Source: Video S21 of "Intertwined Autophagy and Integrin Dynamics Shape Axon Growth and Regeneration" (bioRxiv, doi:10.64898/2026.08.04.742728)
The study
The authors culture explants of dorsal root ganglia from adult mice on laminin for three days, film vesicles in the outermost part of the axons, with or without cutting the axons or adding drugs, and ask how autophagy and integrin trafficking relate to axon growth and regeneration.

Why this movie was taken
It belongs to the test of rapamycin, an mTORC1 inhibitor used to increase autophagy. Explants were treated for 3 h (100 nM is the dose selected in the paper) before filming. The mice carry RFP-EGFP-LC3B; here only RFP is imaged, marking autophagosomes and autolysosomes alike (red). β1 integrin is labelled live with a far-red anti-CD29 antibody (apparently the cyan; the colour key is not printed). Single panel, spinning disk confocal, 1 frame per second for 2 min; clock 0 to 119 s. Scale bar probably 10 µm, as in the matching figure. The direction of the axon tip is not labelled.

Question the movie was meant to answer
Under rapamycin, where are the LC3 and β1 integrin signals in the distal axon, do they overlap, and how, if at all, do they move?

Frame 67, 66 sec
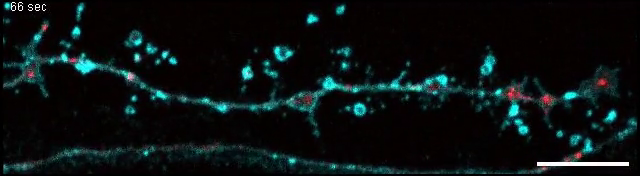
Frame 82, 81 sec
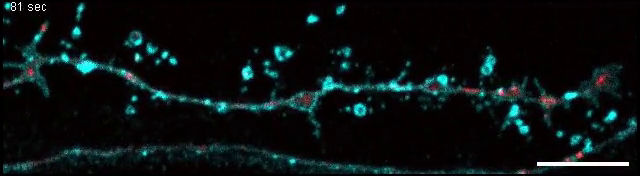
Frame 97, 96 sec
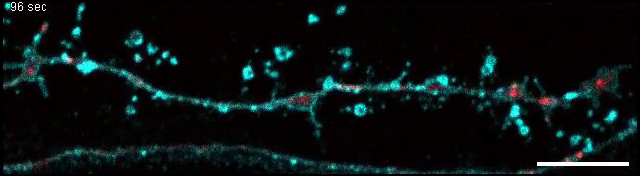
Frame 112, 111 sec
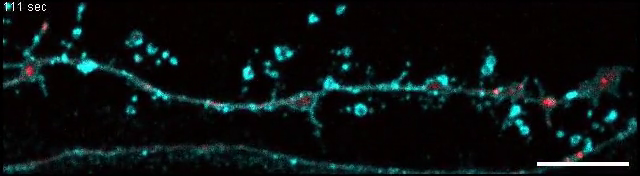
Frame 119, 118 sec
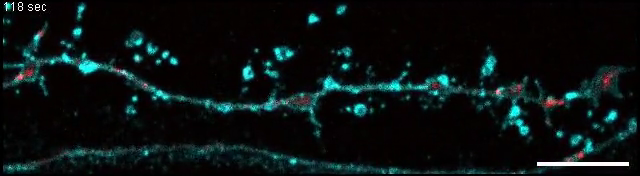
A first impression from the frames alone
LC3 compartment repeatedly shuttles between its swelling and one near-fixed integrin spot. Seen: LC3 lies against the integrin spot at about 61 s, is back in the body by 66-68 s, reaches out again at 71-74 s, is back at 78 s, touches at 81-85 s, is back at 91-96 s, and returns to the spot at 98 s. It then passes it by about 1 µm and is beside it again at 111-118 s. The integrin spot shifts far less. The notes treat these as separate encounters; together they form a recurrent shuttle of about 1-1.5 µm, with roughly 10-17 s between visits. Known: young distal autophagosomes can shuttle both ways with kinesin and dynein engaged. Inference: the integrin spot may mark a gate, a microtubule end or an organelle contact site at the swelling's exit, where a compartment is tested before export. One outward excursion (71-81 s) does release an elongated LC3 compartment onto the shaft, the others do not. Several interchangeable LC3 puncta could give the same pattern.

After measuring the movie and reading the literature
Autophagy vesicle zigzags past a fixed integrin spot
In one rapamycin-treated sensory axon, a single autophagy vesicle runs back and forth by 1 to 3 µm between a swelling and the shaft and crosses a fixed integrin spot several times; the spot is not its turning point, although a weaker influence cannot be ruled out from one vesicle.

Tests that the gate idea needs but this movie cannot give: labelled microtubules, motors or contact sites, and more axons with both labels. The tests that could be run, for dwell and turning at the spot, came out negative but weak.

What is seen is one LC3 punctum in one axon. Drift-corrected kymographs show it zigzagging continuously from about 31 s to the end. In the window given it turns back in the swelling at 68, 77 and 92 s and on the shaft side at 74, 83 and 104 s, with excursions of 1.05-2.7 µm, while the integrin spot moves only 0.08 µm SD. The first reader's back-and-forth is therefore real. The tip is at the right in Fig. 10A, so shaft-side means toward the soma.

Three parts of the account do not hold. The elongated compartment that 'leaves' at 71-81 s is another organelle, coming from the next distal swelling at about 62 s and passing over the spot. There is no rhythm in position (p = 0.91) or in LC3 intensity at the spot (p = 0.34). And the spot is not a hard gate: only 1 of 4 shaft-side turns lies within 0.2 µm of it, and 2 of 4 lie 1 µm or more beyond. By contrast 3 of 3 swelling-side turns agree within 0.1 µm.

A weaker role is not excluded. The punctum parks beside the spot at the end. Occupancy near the spot is 22 frames against 18 expected (p = 0.32), but the test would catch even a hard gate in only 7% of simulated runs by occupancy and 60% by turning distance. Visits to nearby integrin-free positions are as frequent, yet a shuttling vesicle must cross them anyway. Integrin signal also rises with the punctum just after it crosses the spot, at 101-107 s: 62 against 40 at the same place and similar LC3 brightness 47 s earlier. That may be integrin carried by the vesicle, or imperfect colour separation.

The simplest reading remains non-processive movement bounded by a swelling. LC3 tracks that pause or reverse occur in 3 of 4 other movies opened and in the control and rapamycin kymographs of Fig. 8A. The paper prints this very track in Fig. 10A without comment and describes frequent direction changes of growth-cone autophagic vesicles. The nearest opened paper, PMC10304398, measures reversals and pauses of axonal autophagosomes. What is left is the overlap with a fixed integrin spot, in one vesicle.

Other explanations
1. Hard gate that every compartment must turn at: about 2%. Against: 2 of 4 shaft-side turns lie 1 µm or more beyond the spot (0.98 and 2.5 µm) and the transit compartment passes.
2. Weak docking or exchange site: about 10%. For: parking at 110-119 s, one turn on the spot, added integrin signal on the punctum after the 98 s crossing. Against: dwell and turns no better than chance, a test with little power.
3. Several interchangeable puncta mimic the shuttle: about 8% for the zigzag, since identity across the crossings at 57-61 and 73-75 s rests on continuity only; shown for the supposed release at 71-81 s, which is another compartment.
4. Swelling geometry or microtubule ends set the distal turn: compatible with the best explanation; unlabelled and untested.
5. Artefact (drift, focus, colour bleed or compression): about 5% for the zigzag, as drift is far smaller; for the integrin increase at 101-107 s it is not excluded. Red-to-green slopes were between about -0.01 and 0.15 in the swellings, but 0.18-0.62 at x472-492.

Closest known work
PMC10304398 (opened) is nearest: directional reversals and pauses of axonal autophagosomes, attributed to kinesin-dynein tug-of-war. Same: non-processive autophagic vesicles. Differs: iPSC and cortical neurons, LRRK2, no integrin. PMC9768381 (opened): vesicles with under 5 µm net movement binned as bidirectional/stationary. PMC6884526 (opened): LC3b/SIPA1L2 amphisomes stop preferentially at labelled boutons; the nearest example of stopping at a defined site, with counted stops. Maday et al. 2012 was not available (PMC3283993) and is a lead from memory. One search on LC3 with integrin or focal adhesions in axons returned nothing matching. Left as new: only that, in this one adult DRG axon, the zigzag overlaps a fixed β1 spot.

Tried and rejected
Rhythm of position (p = 0.91) and of LC3 intensity at the spot (p = 0.34): none found. Slowing at the spot: 1.6 against 2.1 px/frame within 3 px, but not slower once the final 12 s are left out. Occupancy and turning distance against a confined-walk null: not significant, low power. Release of the elongated compartment from the shuttling one: rejected. LC3 bleed at the spot itself: r = -0.05, but shaft-side of it green follows red (r = 0.78), which my first report had left unpursued.

